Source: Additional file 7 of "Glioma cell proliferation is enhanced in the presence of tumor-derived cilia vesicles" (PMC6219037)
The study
The authors made human patient-derived glioblastoma cell lines whose primary cilia carry a stable fluorescent tag, so that cilia and ciliated cells can be followed live in culture, and they ask how cilia relate to tumour cell growth.

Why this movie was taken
It is one of a set of time-lapse recordings describing tagged cilia on living cells. The cells are L0 glioblastoma cells, clone F5, with a piggyBac-inserted transgene for full-length mouse Arl13b fused to GFP. Arl13b is a small membrane-bound GTPase found in cilia, so green marks the cilium. No nuclear dye is mentioned for this movie. Adherent cells in a glass-bottom dish at 37 °C and 5% CO2 were imaged by widefield epifluorescence (40x air objective, 1 s exposure). Single panel; scale bar 5 µm. Images were taken every 10 min in a 24 h recording; the file has only about 30 frames, so it is probably an excerpt (about 5 h if no frames were skipped), and its place in the recording is not stated. No clock is printed.

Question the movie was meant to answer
How does a primary cilium on a live glioblastoma cell behave over time?

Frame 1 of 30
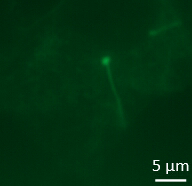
A glioblastoma cell is holding out a long primary cilium, a single antenna-like projection whose microtubule core (axoneme) grows from a basal body, the cell's mother centriole. The ciliary membrane is continuous with the plasma membrane but has its own protein composition, maintained by a gate at the base and by intraflagellar transport, which carries cargo to and from the tip. Arl13b is anchored in this membrane by a lipid, so Arl13b:GFP outlines the ciliary membrane rather than the microtubules. In other cells, cilia receive signals such as Hedgehog, are usually resorbed before division, and can shed vesicles from their tips; extra Arl13b can also lengthen them. The movie asks whether this cilium keeps its length, bends, sheds membrane or is lost over hours.

At the start the cilium is fully assembled, about 11 µm in projection and gently curved, while a neighbouring one, probably on another cell, spans about 5 µm. The weak haze around them is probably Arl13b:GFP elsewhere in the cells plus autofluorescence. Arl13b is concentrated in a bulb at one end of the long cilium. The bulb could be a swollen tip loaded with membrane and cargo, or a pool at the base; without a basal body marker, the polarity is open. The opposite end fades and broadens, probably because it tilts out of focus.

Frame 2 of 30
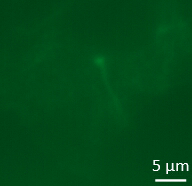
The glioblastoma cell keeps its cilium at full length while the shaft changes angle. About 11 µm can still be traced, and the bulb end has shifted about 1 µm sideways while the faint opposite end has stayed nearly in place, a swing of roughly 7°. Primary cilia generally lack the dynein-driven beat of motile cilia, so a slow shift over about 10 min (if no frames were skipped) probably reflects passive bending in the medium, cortical forces on the basal body, or small movements of the cell. A pivot around the faint end would suit a base there and a swollen, Arl13b-rich tip at the bulb, but one interval with a poorly resolved end cannot settle this.

The bulb remains attached, with no sign of shedding. Both cilia look dimmer and broader against a raised background, mostly from defocus, so this is not evidence that Arl13b left the membrane or that the neighbouring cilium is being resorbed.

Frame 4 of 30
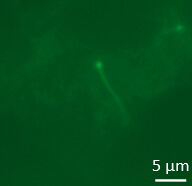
The glioblastoma cell keeps its cilium fully assembled over about 20 min (if no frames were skipped), so length is being held steady rather than resorbed. Arl13b:GFP still outlines about 11 µm, and the signal that dimmed earlier has returned in both cilia together, which supports the earlier view that the fading was defocus rather than Arl13b leaving the membrane. In other cells, steady length reflects a balance of tubulin addition and loss at the tip, served by intraflagellar transport.

The shaft now shows a shallow double curve. Its bulb has moved about 0.6 µm, roughly along the shaft, and the earlier sideways swing has not continued. This weakens the simple pivot and fits small shifts of the cell or passive bending. The bulb, now compact, stays attached, with no shedding visible.

The neighbouring cilium, about 4 µm long, now has an Arl13b-rich spot at the end away from the long cilium, whereas at frame 1 its nearer end was the brighter. It may have swung round, or that end may have come into focus. Such concentrations may be common in these cells, but which end one marks remains open.

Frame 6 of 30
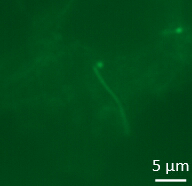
The glioblastoma cell's cilium has rearranged at its Arl13b-rich end: the bulb, in line with the shaft until now, sits about 1 µm to one side of the shaft's end. The bulb barely moved, while the adjoining shaft bent away from it, and the offset appeared within the last interval (about 10 min if no frames were skipped). The membrane may be sharply hooked there, or a bud may be pinching off, as other cells' cilia do at their tips. The bulb could also be a separate Arl13b pool, perhaps near the base. Any connecting neck is too faint to confirm, so shedding is possible but not shown.

The shaft itself is not being resorbed. It traces about 12 µm with a stronger double curve, and the extra 1–2 µm at the faint end probably comes from better focus or less tilt rather than axoneme growth. The neighbouring cilium keeps its Arl13b spot, but its visible tail is only about 3 µm long, which tilt could explain without resorption.

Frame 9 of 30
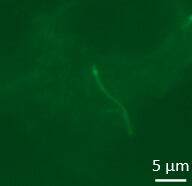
The glioblastoma cell still holds the Arl13b-rich bulb on its cilium, so the possible shedding raised at frame 6 has not happened, though it is not ruled out. The offset bulb first joined the shaft through a short hook, then came to lie over the shaft with a faint stub of about 1 µm beyond it, an arrangement that persists now. A flexible, hooked end that swung around would explain this, the stub being the top of the bend. Alternatively, the stub is the shaft's true end, and the bulb is Arl13b-rich membrane on its side that is shifting or beginning to bud. Such mobility suits a free tip here, but polarity is still unproven.

The shaft spans about 12–13 µm and its double curve has sharpened, while the opposite end, in good focus, ends plainly. A faint strand, about 3 µm long, arches away from the shaft about two-thirds of the way from the bulb. It has been there since frame 6 and could be a fold of cell membrane touching the cilium, so contact with the cell surface may be helping to bend it.

The neighbouring cilium has travelled almost 3 µm and swung by roughly 45°, independently of the long one, probably carried by movement of its own cell. It is now leaving the field.

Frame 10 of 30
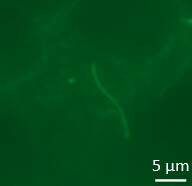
The glioblastoma cell has probably shed the Arl13b-rich bulb from its cilium. The shaft now ends plainly, and a compact spot of about 1 µm, blurred by the optics, lies about 4 µm away with no visible connecting thread. The spot carries about three-quarters of the extra Arl13b:GFP signal the bulb had held, and no spot nearly as bright was free in the cell haze before. The stub seen at frame 9 was therefore probably the true shaft end, with the bulb budding from or stuck to its side.

The cilium lost little or no length, still spanning about 13 µm, so this looks like release of membrane rather than resorption or severing of axoneme. In other cells, actin-dependent release of such ectosomes removes membrane and receptors from cilia (PMC9438925), and L0 cells carrying this transgene are reported to excise their distal tips (PMC10571910). This suits a tip at this end.

The separation fell between frames, so an unrelated vesicle cannot be excluded, with the bulb's Arl13b having dispersed. A thread too faint to detect is also possible. The opposite end is sharp and still has no bulb. The neighbouring cilium keeps its spot while its tail swings further.

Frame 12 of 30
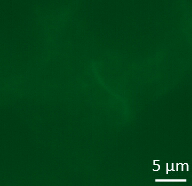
The glioblastoma cell still holds its cilium, but the shaft is bending more sharply and the end away from the former bulb is probably tilting out of focus. That outer third first kinked and blurred while the middle stayed traceable, and the visible span has gone from about 13 to 11 µm. The kink formed close to where the faint strand had met the shaft, so a local contact may be holding it there. Uneven blurring favours tilt over resorption, although some shortening cannot be excluded. The cells' Arl13b haze faded too, so the dimming is mostly defocus rather than Arl13b loss.

The separated spot shifted about 1.5 µm toward the cilium, grew faint, and is now undetectable. A vesicle free in open medium should diffuse much farther in about 10 min (if no frames were skipped), so the spot was probably held back by a tether, the cell surface or its coat, or lay inside the cell. That does not argue against release: in another recording of this clone, a tip bulb cut off from its cilium stayed within about 10 µm of it for about two hours, moving only 1–3 µm per interval. The former bulb end has now stayed almost still while the opposite end moved, which weakens the case for a tip at the bulb.

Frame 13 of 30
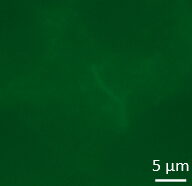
The glioblastoma cell is holding its cilium at steady length while the sharply bent outer third swings further. The visible span is still about 11–12 µm, so the shortening I allowed for at frame 12 has not continued, which favours tilt over resorption. The end opposite the former bulb has moved about 1 µm, while the former bulb end has hardly shifted.

The kink keeps roughly the same angle. A stiff, elastic axoneme would normally straighten within seconds once a passing force stopped, so a bend lasting about 10 min (if no frames were skipped) suggests a sustained load, such as contact with the cell surface or a pull at the base, or a lasting deformation of the axoneme. The moving end could be a free tip or a base carried by the cell, so polarity remains open.

No distinct Arl13b spot has reappeared; a smudge a few micrometres beside the shaft is too faint to identify as the separated material, so shedding remains unproven.

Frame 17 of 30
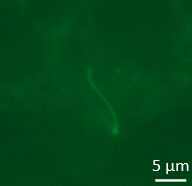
The glioblastoma cell keeps its cilium assembled while the kinked outer third relaxes into a smooth double curve. The end opposite the former bulb has swung about 2 µm, the other end less than 1 µm. Most of the unbending came early in these roughly 40 min (if no frames were skipped), which argues against lasting axoneme damage and fits a sustained load that eased or shifted.

An Arl13b-rich bulb is now clear at the swinging end. Defocus alone does not explain its appearance, because this end was sharp and plain at frame 10; the Arl13b gathered here, or the end turned up, during the blurred interval since. It could be a swollen tip, a pool at the base, or a segment seen nearly end-on. The span is about 12 µm, roughly 1 µm or more below frame 10 although the whole shaft is in focus, so an upturned end or slight shortening is likelier than tilt of the whole shaft. Because both ends have now shown a bulb, my earlier use of the first as a hint of the tip no longer holds.

A faint spot beside the former bulb end stayed put, then moved about 1.5 µm away; it could be the separated material or an unrelated vesicle, so shedding remains unproven.

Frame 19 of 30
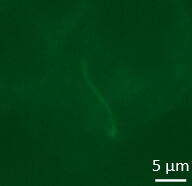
The glioblastoma cell is letting its cilium unbend slightly while more of the shaft comes into view. The double curve has opened a little over the last two intervals, but the ends are now about 12.5 µm apart instead of 11, and the length along the shaft has risen just as much, from about 12 to 13 µm. Straightening within the plane therefore accounts for little of the gain. An end that had been turned up may be lying flatter, or the cilium may be lengthening; blur at the ends adds uncertainty. There is no resorption, and growth is possible but not firm.

The mobile end has switched. The former bulb end moved about 1.4 µm, mostly in the last interval, while the end now carrying the Arl13b-rich bulb shifted only about 0.5 µm. Relative stillness therefore cannot identify the base.

The bulb has persisted, sharpening and then dimming along with the shaft and cell haze, so defocus explains the fading better than Arl13b loss. The nearby spot moved about 0.7 µm, then blurred into the haze, leaving its origin unresolved.

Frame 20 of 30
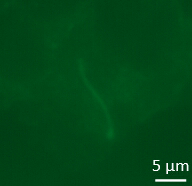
The glioblastoma cell keeps its cilium assembled, and now the whole shaft is shifting sideways rather than one end swinging. Both ends and the middle moved about 0.4–0.8 µm, largely in the same direction, as expected if the cell carried the cilium along; slight stage drift could contribute. With both ends moving in a similar way, this interval gives no help in finding the base.

The double curve did not measurably open further. The ends are now about 13 µm apart instead of 12.5, a change as large as the uncertainty at the blurred ends, so by itself it is not evidence of axoneme growth or of further unbending. The Arl13b-rich bulb stays attached at the same end, slightly more diffuse, as is the shaft, which suggests defocus rather than dispersal.

The spot that lay beside the opposite end has not become distinct again, so nothing further can be said about the separated material.

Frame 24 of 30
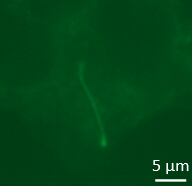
The glioblastoma cell keeps its cilium assembled while the half nearer the Arl13b-rich bulb straightens, leaving most of the remaining bend toward the opposite end. The bulb moved about 1.9 µm, both sideways and outward, mostly in the last two intervals, and the other end shifted less than 1 µm. The length along the shaft is about 14 µm, little changed from frame 20 but about 2 µm more than at frame 17. The shaft is well focused in both frames, so tilt of the whole shaft could hide little of that. An end that was turned up then and lies flat now, or slow elongation of the cilium, is the likelier cause. The bending itself probably reflects easing load or movement of the cell surface beneath.

The bulb blurred, then became compact and brighter as the whole shaft sharpened. A small spot loses more peak brightness to defocus than a line, so focus could explain this, although some Arl13b accumulation is possible. No material separates.

The bulb now projects near or just beyond the visible edge of the cell haze. That would suit a free tip better than a base, which usually lies nearer the nucleus, but thin cell margins may be invisible here, so polarity remains open.

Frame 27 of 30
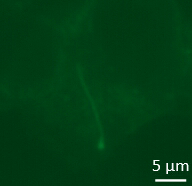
The glioblastoma cell holds its cilium at steady length while the remaining bend moves from one end to the other. The end opposite the bulb, hooked at frame 24, came into line with the shaft in the first interval, and a gentle bend grew about 2–3 µm from the bulb, leaving a single shallow curve. The straightening I described near the bulb at frame 24 has therefore partly reversed, so the shaft is not simply relaxing; changing contacts with the cell surface or small cell movements are probably reloading it locally.

The bulb crept about 0.9 µm outward over two intervals, then slipped back about 0.3 µm, while the length along the shaft stayed between 14 and 15 µm, so within this interval neither growth nor resorption is shown.

Arl13b still forms a bulb with a tapered neck and releases nothing visible. The bulb peaked in brightness one frame ago, then dimmed along with the shaft and cell haze, holding a nearly constant share of the shaft's signal, which favours focus over real accumulation or loss. With both ends flexing, polarity stays open.

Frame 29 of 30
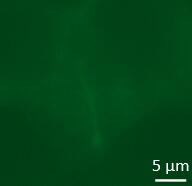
The glioblastoma cell still holds its cilium assembled, while the half carrying the Arl13b-rich bulb shifts inward and the bend redistributes. The bulb first slipped about 0.5 µm back toward the shaft, then moved about 0.7 µm sideways, while the opposite end stayed nearly in place. The bend near the bulb opened, leaving a gentler one closer to mid-shaft, which continues the local reloading suggested at frame 27. The visible boundary of the cell haze also seems to have moved inward on the bulb's side, so a small retraction of the cell could be carrying this half, although blurring makes that boundary uncertain.

The end-to-end span fell from about 13.5 to 12.5–13 µm. Tilt, or a faint end lost in blur, explains this as well as slight resorption.

Arl13b still forms an attached bulb, with no visible shedding. The bulb, shaft and cell haze blurred together as the background rose, so defocus rather than Arl13b loss probably explains the dimming. Polarity remains open.

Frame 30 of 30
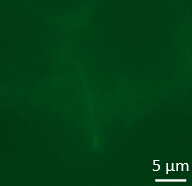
The glioblastoma cell ends the excerpt with its cilium still assembled, its shaft making only another small bending adjustment. The middle and the Arl13b-rich bulb shifted about 0.3–0.5 µm to the same side, while the part nearer the opposite end moved little or slightly the other way, leaving a single shallow curve. This slow, uneven shift continues the local reloading seen since frame 27, and probably reflects cell-surface contact or small cell movements rather than an active beat.

The end-to-end span has returned to about 13.5–14 µm, so the slight resorption I allowed for at frame 29 is now unlikely; tilt or a blurred end explains that dip better. Arl13b still forms an attached bulb and nothing separates. The bulb dimmed together with the cell haze and background, so selective loss from the cilium is not shown.

Over the excerpt, the cilium bends repeatedly and persists, ending longer in view than it began. Release of the first bulb is the best reading of frame 10 but was not caught in the act, a second bulb gathered at the opposite end, and the base-to-tip direction remains unproven.

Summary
A primary cilium is a membrane-covered microtubule antenna growing from the mother centriole. Arl13b:GFP, lipid-anchored in its membrane, traces its outline. Assuming 10 min per frame, this glioblastoma cell kept one long cilium assembled for about 290 min. It spanned about 11 µm at 0 min, bent into a double curve by 80 min, kinked in its outer third around 100–120 min, then slowly unbent, ending as a shallow curve spanning about 13.5–14 µm. These slow, irregular changes probably reflect cell movement, surface contact or changing load, rather than active beating. The kink formed near a faint strand, perhaps a membrane fold, that met the shaft.

An Arl13b-rich bulb sat at one end until 80 min. At 90 min that end was plain and a separate spot lay about 4 µm away, carrying about three-quarters of the bulb's extra signal. The opposite end, sharp and plain at 90 min, carried a bulb by 150 min that stayed attached. Brightness mostly rose and fell together with the cell haze, so defocus explains much of the dimming. A neighbouring cilium swung independently before leaving the field.

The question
Partly answered. This cilium persisted for hours without lasting resorption while bending, swinging and straightening repeatedly (frames 1, 9, 13, 24 and 30). Its path could be traced to the last frame, so the dimming in frames 13 and 30 is not ciliary loss. Membrane release between frames 9 and 10 is the likeliest reading, but not proven, because the separation fell between frames and the spot soon faded. Its slow movement does not count against release: in another recording of this clone, a cut-off tip bulb stayed near its cilium for about two hours. The base and tip could not be told apart, and true three-dimensional length was not measured. The movie follows one cilium, with brief views of a second, for about 5 of 24 h. No division is seen, so it says nothing about cilia and proliferation.

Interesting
1. Arl13b was concentrated first at one end (frames 1–9), then at the other (by frame 16). Because the second end was plain while in focus at frames 8–10, its bulb was not simply hidden by defocus. Arl13b may have gathered there, or the end may have turned up at first and been seen end-on; whether it is tip or base is unknown. A basal body marker, fast z-stacks and photobleaching of one end would test this.

2. The bulb was probably released at frame 10 with little loss of shaft. That would suggest ectosome shedding, with moderate confidence from the match in signal. L0 cells with this transgene are reported to excise ciliary tips (PMC10571910). Imaging every few seconds with a second membrane marker, with and without actin inhibition, could catch scission.

3. Projected length dipped by about 1–1.5 µm between frames 10 and 17, then rose by about 2–3 µm by frames 24–26. The shaft was well focused at these times, so tilt of the whole shaft explains little. An end that turned up and then lay flat, or shortening followed by slow growth, perhaps promoted by extra Arl13b, could. Three-dimensional tracing, compared with cilia carrying a different tag at low expression, would separate these. Confidence in true growth is low to moderate.

